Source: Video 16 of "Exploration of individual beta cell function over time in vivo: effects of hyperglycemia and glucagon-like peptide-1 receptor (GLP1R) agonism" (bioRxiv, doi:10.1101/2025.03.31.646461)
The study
The authors graft mouse pancreatic islets into the anterior chamber of the eye of recipient mice and image calcium in individual beta cells of the living, anaesthetised animal over days, in control mice and in two models of type 2 diabetes.

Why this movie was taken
It compares vehicle with a GLP1R agonist in one model. The islet comes from an Ins1Cre:GCaMP6f donor; the recipient is a Gck KI/+ mouse (one disrupted glucokinase allele, mild hyperglycemia) on chow diet, more than 21 weeks after grafting. Green is GCaMP6f, in beta cells only, brighter when calcium rises. Magenta is taken to be PA-mCherry, which marks scattered cells used as landmarks to find the same plane. The paper identifies dark areas within islets as blood vessels. Left: day 8, after intraperitoneal PBS. Right: day 8, after intraperitoneal exendin-4 (1 nmol/kg). Single-plane confocal imaging, acquired at 3 Hz; printed clock 0 to 699.3 s in both panels. Scale bars 25 µm.

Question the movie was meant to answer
What is the calcium activity of the islet's beta cells in space and time after vehicle and after exendin-4, and does it differ between the two?

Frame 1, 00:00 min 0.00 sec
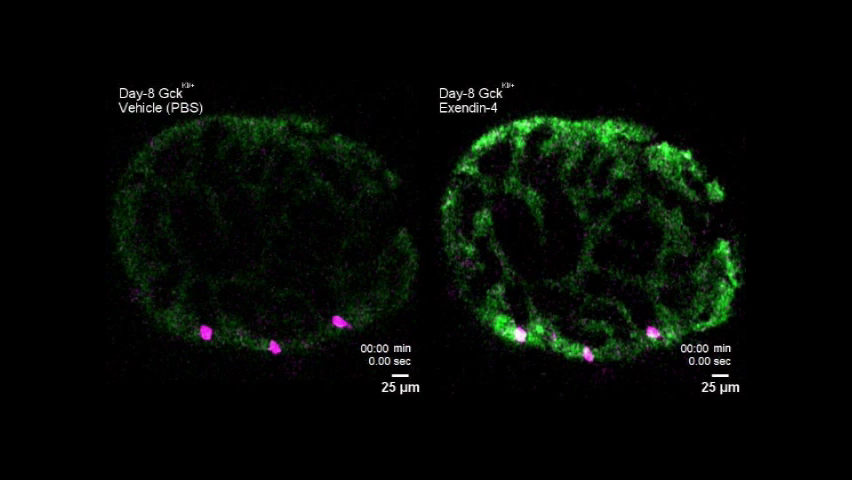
These beta cells sit in an islet engrafted in the eye of a living mouse, supplied by host blood, so they sense the recipient's mildly raised glucose. The disrupted glucokinase allele belongs to the host; the grafted cells carry donor genes. In beta cells generally, glucose metabolism raises ATP, which closes K-ATP channels, depolarises the membrane and opens voltage-gated calcium channels, triggering insulin release. Connexin36 gap junctions spread this excitation, so calcium often rises in coordinated pulses. Exendin-4 activates GLP1R, which raises cAMP and strengthens this glucose-dependent response; the movie asks how that changes activity across the islet.

At time zero, the beta cells after vehicle give faint GCaMP6f throughout. After exendin-4 the signal is roughly three times higher around much of the margin, above all along its upper and lower-left parts. The left margin is much dimmer, so the cells are not all in the same state. Thin cords of weaker cells separate large dark spaces that the study reads as vessels. Three PA-mCherry landmark cells keep nearly the same arrangement in both recordings, so much the same plane is compared.

One instant cannot separate a sustained rise from a passing pulse. Display gain may also be higher after exendin-4, and tissue depth may dim the core, so changes over time will be firmer evidence than levels.

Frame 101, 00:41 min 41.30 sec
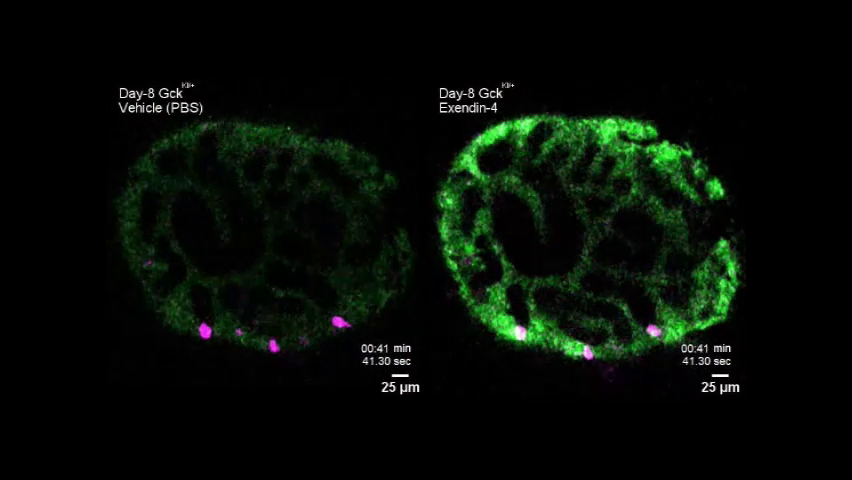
After exendin-4, a further stretch of beta cells comes on: the left margin, dim at the start, climbs steadily over these 41 seconds to about twice its opening GCaMP6f signal. The upper, lower-left and right margins stay high throughout and change far less, so the opening difference was not a brief spike. A rise this gradual is no gap-junction wave, which in slices travels at about 80–100 µm per second (PMC3554663). It looks more like a region reaching a high-calcium phase later than its neighbours. GLP1R-driven cAMP probably supports glucose-dependent calcium entry and store release there, in a sustained plateau or the high phase of a slow oscillation lasting minutes.

After vehicle, the cells stay dim and produce no islet-wide pulse, so host glucose alone is not driving strong coordinated activity in this window. The beta-cell cords now outline dark spaces matching those seen after exendin-4, which strengthens the same-plane comparison.

The inner cords dim and recover, but the islet outline shifts and PA-mCherry landmarks fade in and out, so tissue motion explains that better than calcium cycling.

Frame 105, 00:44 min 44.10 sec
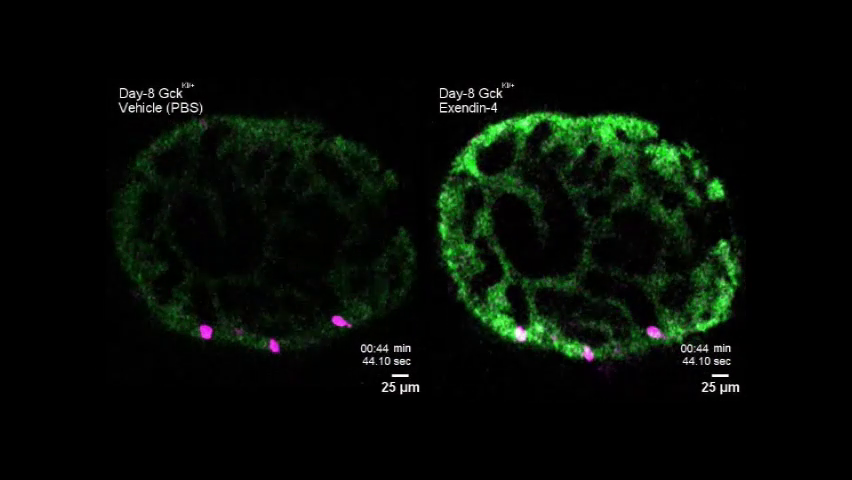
The beta cells do not visibly change state in these three seconds: after exendin-4 they keep calcium high, and after vehicle they stay low. GCaMP6f reports calcium changes within about a second, so a strong synchronous burst or a wave passing through gap junctions could show on this timescale, but no group of cells clearly switches on or off in either condition. That adds a little support for a plateau after exendin-4, though three seconds cannot rule out the high phase of an oscillation lasting minutes.

The upper margin looks more continuously active after exendin-4, but the cords and vessel-like spaces beneath it change shape at the same time. Tissue moving through the optical plane therefore explains this better than newly recruited cells. After vehicle, the inner cords fade while the marginal cells keep their faint signal, probably also from motion rather than a calcium drop confined to the core.

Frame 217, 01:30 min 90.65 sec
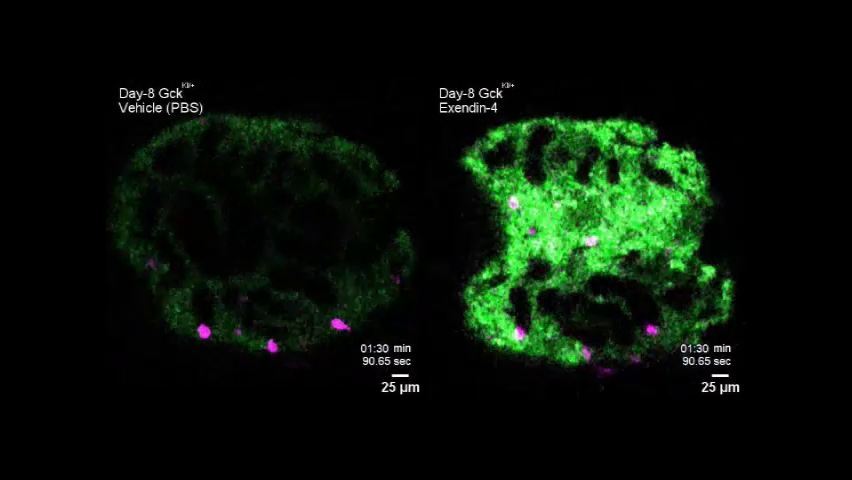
After exendin-4, the beta cells of the left margin keep climbing over these 46 seconds until their GCaMP6f signal nearly matches the rest of the rim, while most of the upper and lower-left margins hold high and no clear wave crosses the islet. More regions therefore share the high-calcium phase now than at the start. The sudden bright centre at the end is almost certainly not a calcium burst. The islet's middle narrows and its large vessel-like spaces vanish, while extra PA-mCherry cells appear within it; the landmark cells at the lower margin stay in place. Calcium entry cannot rearrange tissue like that. The islet probably jerked along the optical axis partway through one scan, briefly bringing another plane into view, probably a shallower cap. Shorter jolts of the same kind occurred near 46 and 70 seconds.

Beta cells in the glimpsed plane also give strong GCaMP6f signal, so high calcium may not be confined to the margin, although shallower tissue would look brighter at any calcium level.

After vehicle, the beta cells remain dim with no islet-wide pulse. Marginal PA-mCherry cells that come and go suggest smaller movements there too.

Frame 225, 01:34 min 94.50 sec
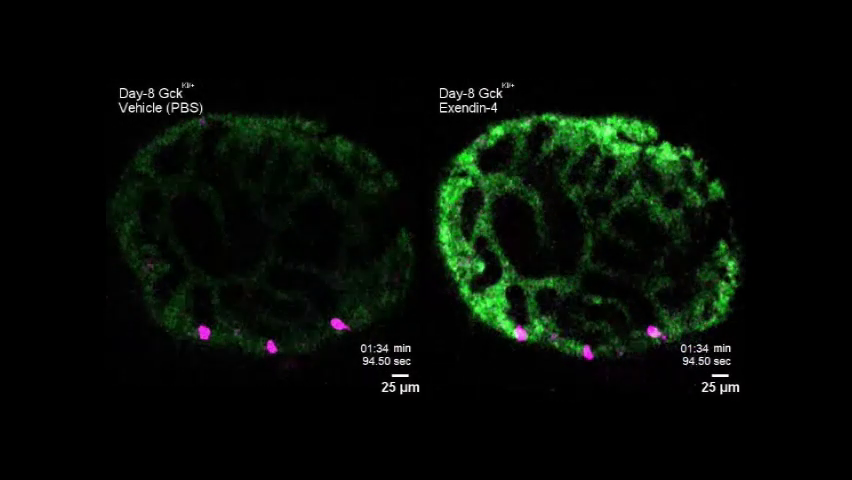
After exendin-4, the beta cells are back in the state they held before the jolt: calcium is high around much of the margin, including the left side, and GCaMP6f is weaker in the inner cords. About one second after the bright centre appeared, the large vessel-like spaces and thin cords had returned in their old arrangement and the extra PA-mCherry cells had gone. That recovery strongly supports brief displacement of the tissue rather than a calcium burst, which could fade this fast but could not restore anatomy.

The marginal cells show no wave or silent phase afterward, so the movement apparently neither triggered nor interrupted their activity, and the high phase, probably sustained by GLP1R signalling, continues. Small changes in the cords are no larger than the ongoing motion.

After vehicle, the cells stay at low signal without a coordinated pulse.

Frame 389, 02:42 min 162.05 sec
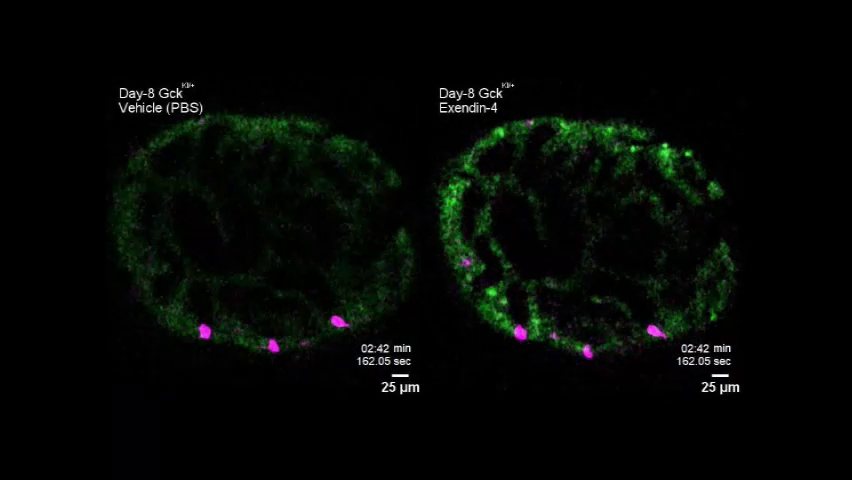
After exendin-4, the beta cells leave the high-calcium phase region by region. The upper margin loses half its GCaMP6f rise by about 100 seconds and the lower and right margins by about 110 to 115. The left margin meanwhile is still at its peak, and falls only between about 130 and 160 seconds, leaving scattered brighter cells. The cells that joined last are therefore also the last to stop, as if the whole active episode were shifted later there. Overall it resembles the high phase of a slow oscillation ending with regional delays, rather than a drug-driven plateau, though a lasting decline remains possible.

In beta cells generally, reopening K-ATP channels repolarise the membrane and calcium pumps clear the cytosol; probably these regions reach that point at different times because coupling between them is loose. Repeated jolts interrupt the fall, but the lower-margin landmarks and vessel-like spaces return to place as the signal keeps declining, so motion alone is unlikely. A newly visible PA-mCherry cell suggests slight refocusing, and some bleaching is possible.

After vehicle, the signal stays low without a coordinated pulse, so the gap between conditions has narrowed.

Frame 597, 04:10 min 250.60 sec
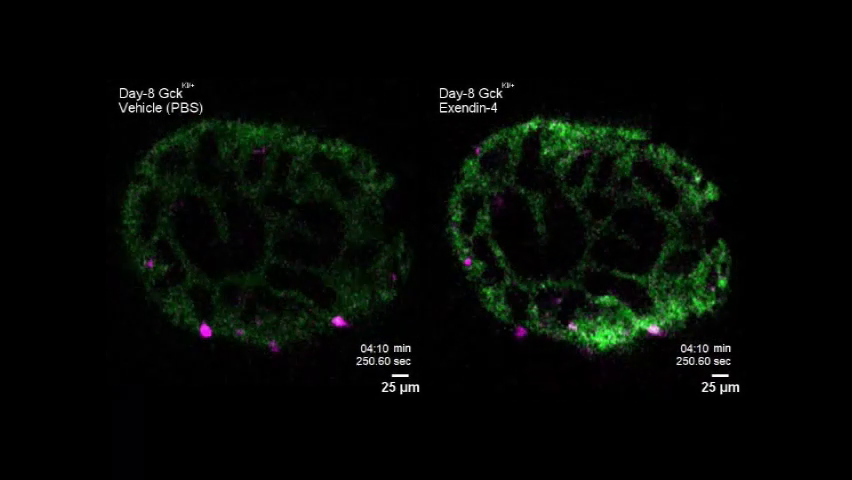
After exendin-4, the beta cells fire again, so the fall described last time was not a lasting decline. Calcium stays low until about 204 seconds, then a single pulse sweeps nearly the whole margin. The lower, right and upper-left cells are up by 206 seconds, the upper margin by 208 to 209, and the lower-left margin last, by 211 to 213. The regions fall almost together near 216 seconds, after roughly ten seconds of activity. Spread over some seven seconds fits gap-junction propagation through an islet this large; waves in slices run at about 80–100 µm per second (PMC3554663), so the lower-left lag implies somewhat weaker coupling there. The inner cords brighten too.

A second pulse, from about 237 to 253 seconds, stays regional: it is strongest between the lower landmarks and along the lower-right margin, while the left margin stays at baseline. The same islet thus produces both a nearly complete wave and an incomplete one, a distinction described before in eye grafts (PMC8397709). cAMP may help by boosting calcium entry and store release.

A jolt at 205 seconds and some refocusing disturb the view, but landmarks are in place as the first pulse spreads, and vehicle shows no comparable rise.

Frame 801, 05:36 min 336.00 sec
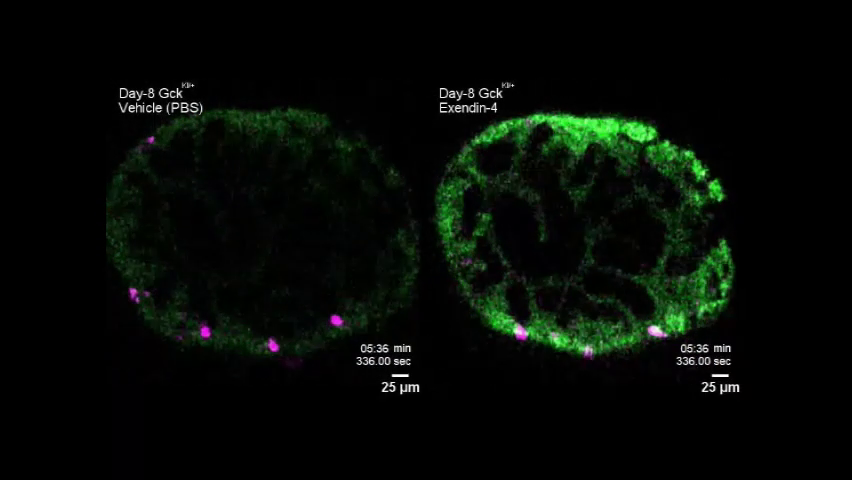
After exendin-4, the beta cells alternate between incomplete pulses and a near-complete wave. The lower burst fades by about 259 seconds. From about 266 to 280 seconds the lower, right and upper margins fire together while most of the left margin stays low. The upper margin fires again near 295 seconds, followed by the lower margin near 302. These pulses recur about every 25 to 30 seconds and stop short of the left side, so excitation there probably fails to reach threshold.

The next one succeeds. Cells at the upper right are up by 322 seconds, the lower margin follows at about 327, and by 331 nearly the whole margin is active, including the left. The inner cords more than double their signal with the landmarks in place, so inner cells take part. Crossing an islet nearly half a millimetre wide in about four seconds is of the order of 100 µm per second, as expected for gap-junction spread (PMC3554663), with cAMP perhaps helping more cells follow. By 336 seconds the left margin is already easing.

After vehicle, no pulse appears. The cords disappear and the signal drops as marginal PA-mCherry cells come into view, suggesting a plane shift rather than a calcium fall.

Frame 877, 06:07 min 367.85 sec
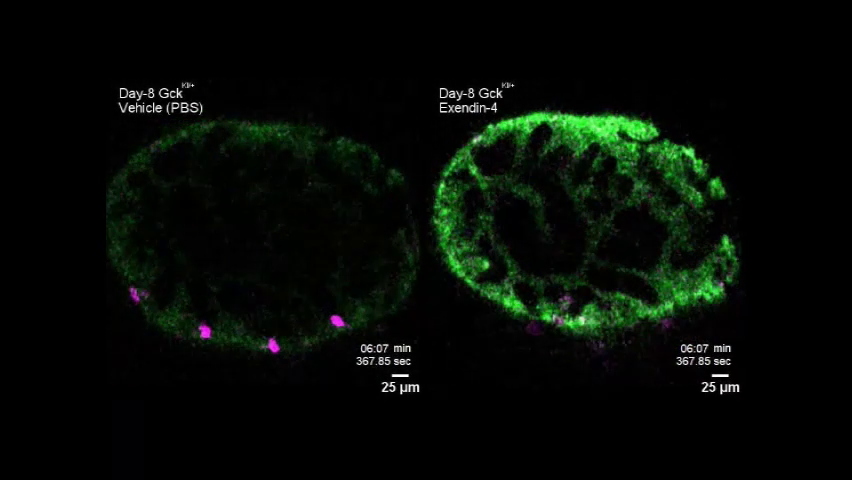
After exendin-4, the beta cells end one near-complete pulse and start another within about 15 seconds. GCaMP6f falls along the left, lower and upper margins between about 332 and 340 seconds, while cells on the right stay bright. The new pulse begins at the lower-left margin at about 348 to 350 seconds, runs up the left side by 351 and reaches the upper margin and the stretch between the lower landmarks by 353 to 354. The left side, last or missing in earlier pulses, now leads, so no fixed pacemaker region drives every wave. In isolated islets, too, the cells that start each wave lie at the periphery and can change from one wave to the next (PMC11820133). Spread within about four seconds suits gap-junction coupling, with cAMP probably strengthening each region's response.

The lower PA-mCherry landmarks are in place during the dip and recovery, so most of it is calcium. The bright upper islet at 356 seconds is a jolt exposing different tissue, and the lower bulge at 365 another. The final clearer cords coincide with fading, displaced landmarks, so they do not establish recruitment of inner cells.

After vehicle, the signal stays low, with no matching pulse.

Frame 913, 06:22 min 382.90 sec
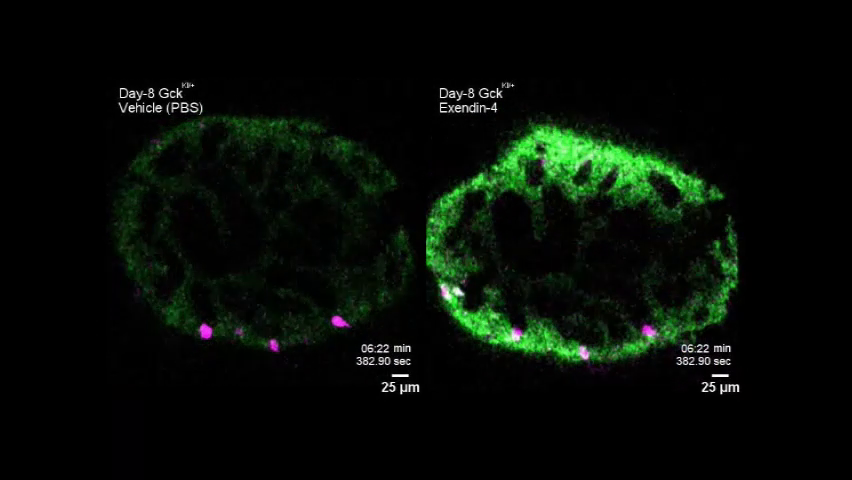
After exendin-4, the beta cells hold the broad rise that began near 350 seconds, with GCaMP6f staying high around most of the margin until at least 380 seconds. This active phase has already outlasted the earlier broad pulses of roughly ten seconds, probably because cAMP prolongs calcium entry; in mouse pancreas slices, exendin-4 given together with stimulating glucose likewise lengthens active time (PMC10826511). No new wave or synchronous fall is visible.

By 370 seconds the lower PA-mCherry landmarks are sharp again, yet the inner cords remain visible through 380, so inner cells carry some signal in the reference plane too, as they did in the pulse near 331 seconds.

The bulging, bright upper islet at 382.9 seconds is another jolt: the inner cords largely vanish and PA-mCherry cells appear at the lower-left margin. A cell near there comes and goes after vehicle as well, and the tissue around it stays dim, which makes shallow depth alone a less likely reason for the exendin-4 brightness.

After vehicle, the signal stays low; the cords re-emerge as that landmark fades, suggesting refocusing.

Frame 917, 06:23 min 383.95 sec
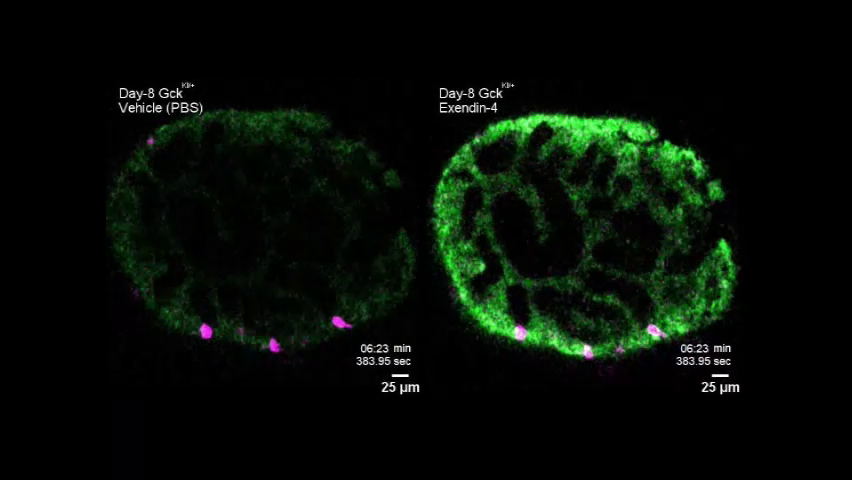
After exendin-4, the beta cells are still in the broad active phase: GCaMP6f remains high around nearly the whole margin one second after the jolt. The bulging upper islet has flattened back to its usual outline, the inner cords and vessel-like spaces have returned, and the extra PA-mCherry cells have gone. The thick bright band was therefore displaced tissue rather than a calcium burst, and the cords' return is not new recruitment. Cells along the thinner upper margin stay bright, so the movement did not visibly end the pulse.

The inner cords now carry clear signal with the three lower landmarks sharp and in place. After vehicle, similarly placed landmarks accompany barely visible cords. This makes higher calcium in inner cells under exendin-4 more likely, probably through GLP1R signalling there too, although small plane differences remain possible and the cords are still weaker than the margin.

After vehicle, calcium stays low, with no pulse.

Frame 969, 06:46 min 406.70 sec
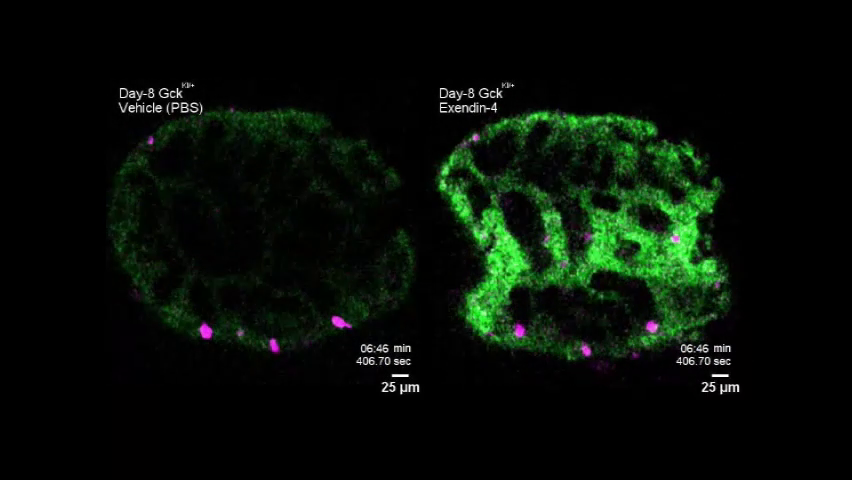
After exendin-4, the beta cells are leaving the broad active phase after about 40 seconds of high calcium. GCaMP6f is high around most of the margin until about 393 seconds. An abrupt dimming of the upper and right islet at 394 to 395 seconds comes with a wider outline and new PA-mCherry cells at the upper left, so it is largely displacement, and part of the signal returns by 400. The fall that follows is calcium: between about 401 and 406 seconds, with cords and lower landmarks in place, the margin between the lower landmarks dims and the landmark cells lose their overlapping GCaMP6f signal. The left margin stays high, again the last region to quiet. Probably K-ATP or calcium-activated potassium channels repolarise the cells while pumps clear calcium, on a later schedule at the left.

The bright central band at 407 seconds is another jolt: the islet's waist narrows, vessel-like spaces change and extra PA-mCherry cells appear. That tissue could be shallower, or active out of phase with the lower margin; one glimpse cannot say.

After vehicle, the signal stays low, with no pulse.

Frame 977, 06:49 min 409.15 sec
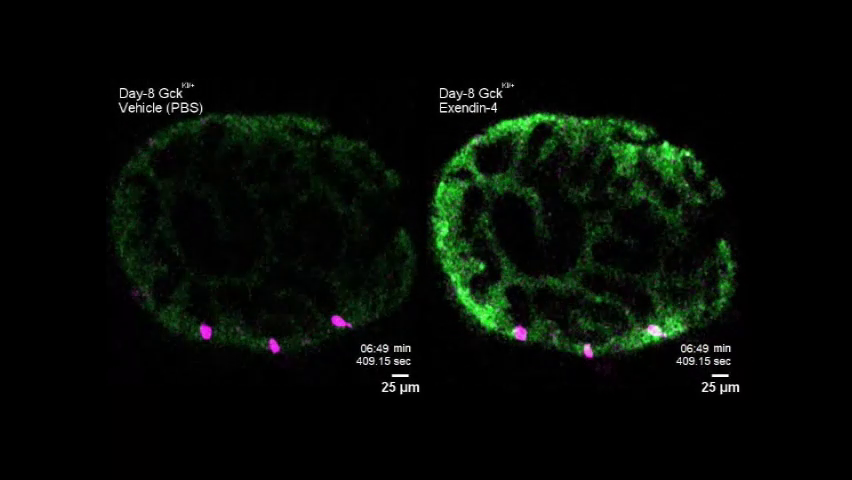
After exendin-4, the beta cells of the left margin still hold high calcium as the islet settles from its jolt, while much of the lower margin remains low. The bright central band was displaced tissue: by 408 seconds it has opened into thick cords around vessel-like spaces, and by 409 the waist has rounded out, the cords are thin and weak again, and the extra PA-mCherry cells have gone.

With the plane restored, GCaMP6f between the left and middle lower landmarks is still dim, so the fall there before the jolt was calcium rather than a shifted plane. Cells beside the right landmark are brighter than a second earlier, but this coincides with the tissue's return, so movement probably contributes. Neighbouring stretches of margin are thus in different phases: the left side still active, the lower side already quiet.

After vehicle, the islet flattens briefly at 408 seconds and exposes another PA-mCherry cell, yet its beta cells stay dim, so displacement alone does not create strong signal there.

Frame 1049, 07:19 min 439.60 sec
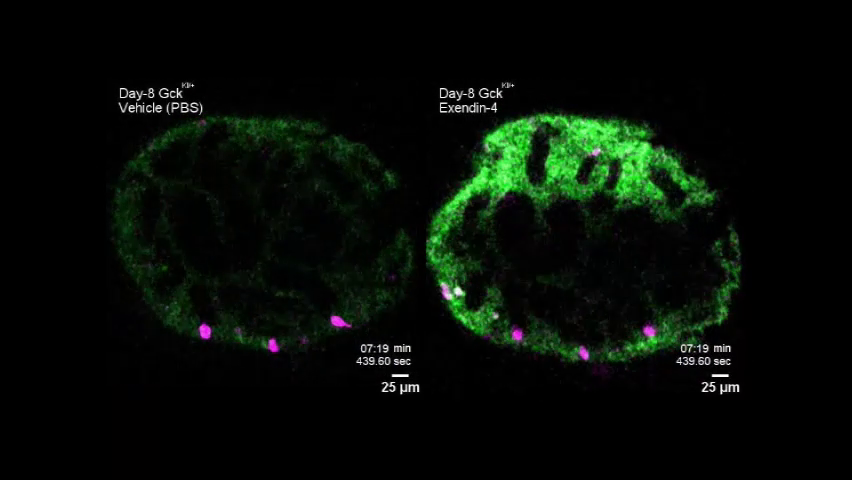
After exendin-4, the beta cells start another broad pulse, this time spreading from a left margin that never fell silent. Until about 418 seconds GCaMP6f is high on the left but low around the middle and right of the lower margin. The upper margin then rises between about 419 and 424 seconds, the lower margin at about 421 to 423, and the right side at 424 to 427. Activity thus travels both ways around the islet from the persistently active cells. It takes about six seconds to cover some 350 µm along the lower edge, or roughly 60 µm per second, within the range reported for islet waves (PMC3554663). Gap-junction spread is therefore likely, with cAMP perhaps keeping the left side active long enough to re-excite its neighbours.

The cords, vessel-like spaces and lower PA-mCherry landmarks are nearly unchanged from 424 to 434 seconds, so this recruitment is mainly calcium.

The broad dimming at 414 seconds coincides with new marginal PA-mCherry cells and lost cords, so it may be displacement. The thick, bright upper islet from 438 to 439.6 seconds is another jolt: inner cords vanish and extra PA-mCherry cells appear.

After vehicle, the signal stays low, with no matching pulse.

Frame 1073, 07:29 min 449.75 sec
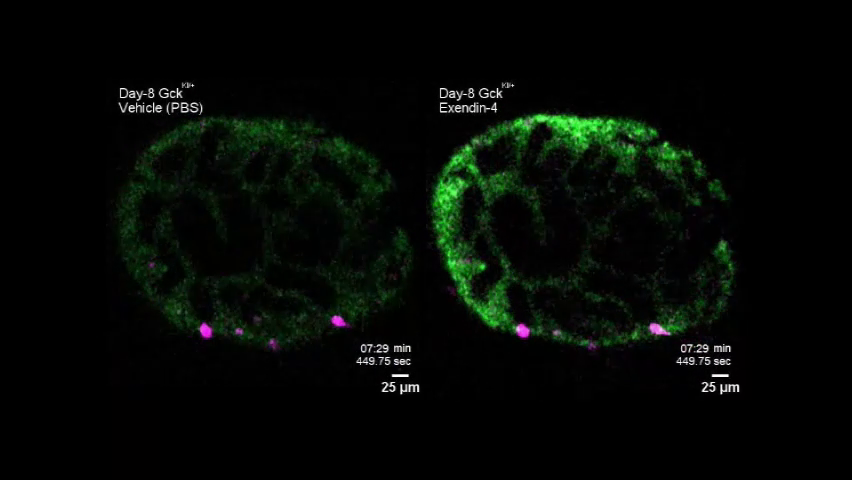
After exendin-4, the beta cells are leaving the broad pulse region by region, in roughly the order they joined it. The lower margin loses half its GCaMP6f rise by about 434 to 437 seconds and the right side by about 437 to 444. By 441.7 seconds the islet has settled from its jolt, and the left and upper margins are still high. The lower and lower-right margins are weak by 443 to 444 while their landmarks remain sharp, so calcium there is falling. Along the lower edge, the end of the pulse therefore travels the same way as its start, which suits a wave passing through coupled cells. The left side stays active much longer, perhaps because its excitability or response to cAMP differs.

The thick, bright upper islet at 447 seconds is another jolt, reversed by 448.

By 449.75 seconds both islets show nearly the same PA-mCherry pattern, including a faint middle landmark, making this a well-matched comparison. The left and upper margins are far brighter after exendin-4, but the lower margin and many inner cords only modestly so; the difference is regional at this moment. After vehicle, the signal stays low.

